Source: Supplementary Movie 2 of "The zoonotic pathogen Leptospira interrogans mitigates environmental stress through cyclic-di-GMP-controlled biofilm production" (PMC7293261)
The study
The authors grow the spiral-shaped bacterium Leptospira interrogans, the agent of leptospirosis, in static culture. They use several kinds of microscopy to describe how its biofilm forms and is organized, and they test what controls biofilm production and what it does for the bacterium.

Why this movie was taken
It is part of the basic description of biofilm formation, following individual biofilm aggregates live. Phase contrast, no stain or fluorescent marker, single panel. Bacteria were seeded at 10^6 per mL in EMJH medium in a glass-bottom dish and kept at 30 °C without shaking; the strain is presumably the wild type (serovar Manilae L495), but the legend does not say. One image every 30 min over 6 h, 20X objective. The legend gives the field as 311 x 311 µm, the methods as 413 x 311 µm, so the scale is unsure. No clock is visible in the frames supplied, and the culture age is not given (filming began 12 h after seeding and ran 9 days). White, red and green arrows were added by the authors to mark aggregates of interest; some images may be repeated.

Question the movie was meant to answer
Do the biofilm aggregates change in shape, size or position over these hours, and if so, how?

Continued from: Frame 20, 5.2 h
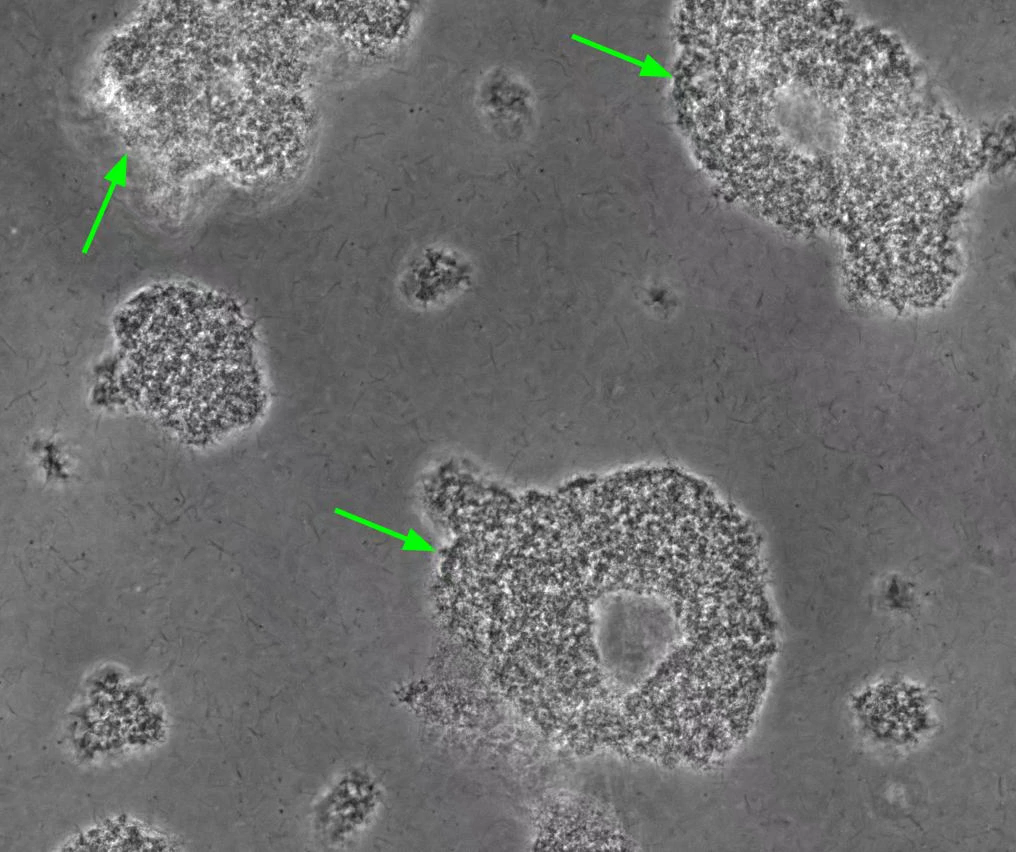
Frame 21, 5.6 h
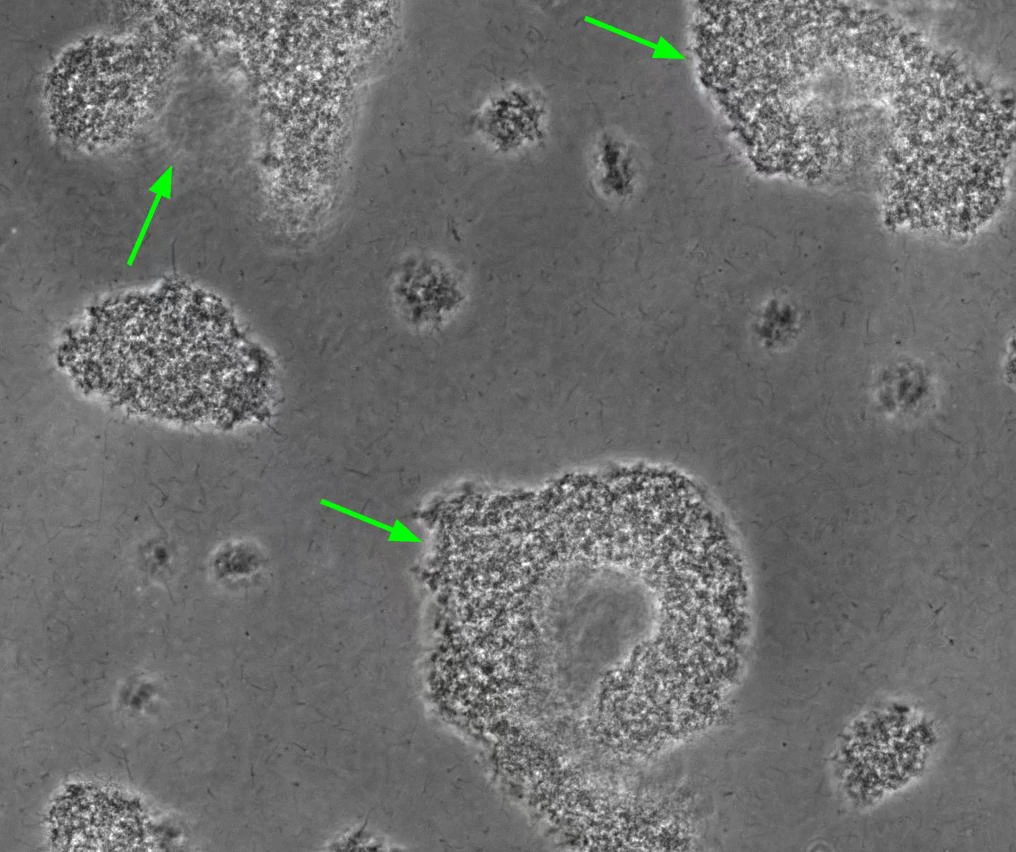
Hollowing now breaches the biofilm's edges: all three arrowed masses open within one interval, and toward the same side. The upper-left mass goes from a compact body with a loose fringe to an arch, its two limbs separated by a nearly cell-free gap under faint haze. The upper-right cavity spreads through its wall as a hazy channel, leaving a horseshoe. The lower cavity widens and its wall on that side thins to a pale zone, though it is not clearly broken.

Cells have probably left, spread out of focus or moved into the limbs. The shared timing and direction weaken my earlier preference for purely local rearrangement; flow or a nutrient or oxygen gradient could contribute.

Fusion continues alongside. The diffuse mass from below joins the lower ring as a broad tail, perhaps stretching the thinned wall, and the ring's ear flattens into a corner. The solid aggregate takes in its side cluster and lengthens, so absorbing a partner does not immediately round it.

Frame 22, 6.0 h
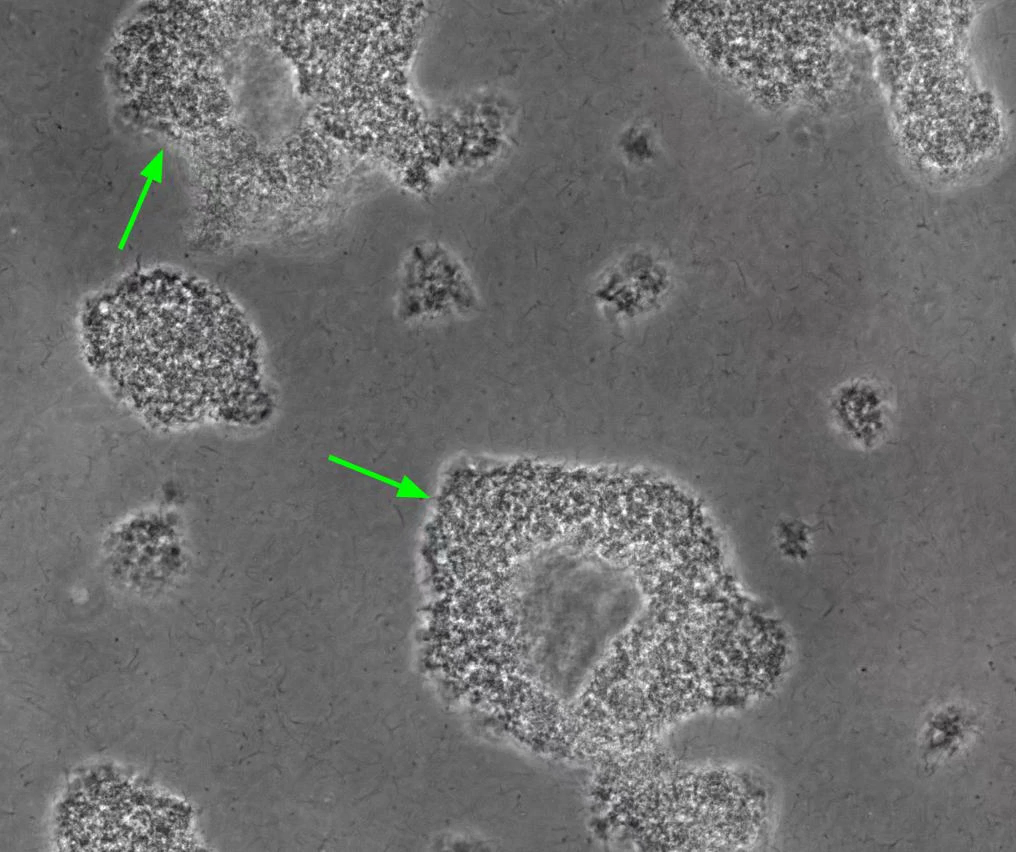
The biofilm reseals two of its three weakened walls, so breaching, like hollowing, is reversible. The upper-left arch becomes a ring again: loosely packed cells, with a hazy skirt outside them, now bridge its limbs. The lower ring's pale zone fills with dense biofilm while its cavity grows slightly, becomes angular and points toward the tail, as if the tail were pulling on it. The upper-right mass, now partly out of view, instead opens into a clear notch between its limbs. These different outcomes weaken the shared flow or gradient I suggested at 5.6 h.

Fusion continues: a lobe on the lower ring and a ragged arm on the upper-left mass probably are nearby clusters no longer seen separately. The tail narrows at its neck but stays attached, while the solid aggregate rounds, leaving one small knob. The lower ring stays broad, so its second spreading has not been followed by a contraction like the one after 2.4 h.

Over six hours, these aggregates move, fuse, round, spread, contract, hollow and reseal within tens of minutes, too fast for division alone. Motile cells held by adhesion and matrix probably drive this, though phase contrast cannot separate motility from flow.

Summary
Leptospira interrogans lives here as free spiral cells among dense aggregates of adherent cells and, presumably, secreted matrix. The biofilm coarsens because whole aggregates move, meet and fuse. A neighbour joins the lower arrowed aggregate by 0.8 h, and the joined mass is nearly circular by 1.6 h, so its cells must exchange neighbours while staying cohesive. Further partners join until 6.0 h. In the paper's other movie, similar aggregates go on to fuse into a branching network.

The largest aggregates also spread, then contract into rings. The upper-right one is broad at 1.6 h and a ring at 2.0 h. The lower and upper-left ones spread together by 2.4 h and both open cavities by 2.8 h; the lower outline then shrinks by about a third in area by 3.6 h. The authors' caption describes a synchronized, collective contraction that forms rings. The lower cavity travels with its ring through several fusions, and the ring spreads again at 5.2 h. At 5.6 h all three arrowed masses open or thin, and by 6.0 h two have resealed.

Division is too slow to explain this: in EMJH the species doubles in about 15 to 18 h (PMC13649119). Flagellar motility balanced by adhesion is a plausible driver, but mature 21-day biofilms turn motility genes down (PMC11442865), and flow, settling and changes in depth remain possible.

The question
Yes: the aggregates change in shape, size and position. The movie shows this clearly, although its causes are only partly answered. Shape changes by rounding (0.8 to 1.6 h), spreading and lobing (2.4 h), contraction into rings (2.8 to 3.6 h), and breaching and resealing (5.6 to 6.0 h). Size rises as neighbours join, as at 0.8 h, and as masses spread, at 2.4 and 5.2 h; it falls as they contract. Position changes by tens of micrometres, as when the lower ring carries its cavity along at 3.6 h. Depth is unseen, sparse sampling and masses crossing the field edge leave some identities uncertain, and the uncertain scale makes distances approximate. The movie holds sixteen different images, which at one per 30 min would span 7.5 h, so the times may be up to a quarter too short.

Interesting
1. Two large aggregates spread in one interval and both form rings in the next, while smaller ones nearby do neither. A flattened sheet may tear at its middle as its cells pull together, or cells may leave a depleted centre. I am confident of the sequence in projected area, but unsure that the masses thin or that the cavity is a true void. Confocal stacks of fluorescent cells with oxygen microsensors would separate these.

2. Fused aggregates round like viscous drops, yet the lower cavity persists through fusions. Adhesion may act like surface tension while something keeps the centre open. I am confident of the rounding, but the mechanism is a guess. Faster imaging of sparsely labelled cells, with flagellar mutants and matrix-degrading enzymes, could test it.

3. Three masses open toward the same side at 5.6 h, then diverge. A brief flow or gradient may have acted, or this may be coincidence; my confidence is low. Passive beads, non-motile cells and wider fields would reveal flow, and rotating the dish would show whether direction follows the setup.

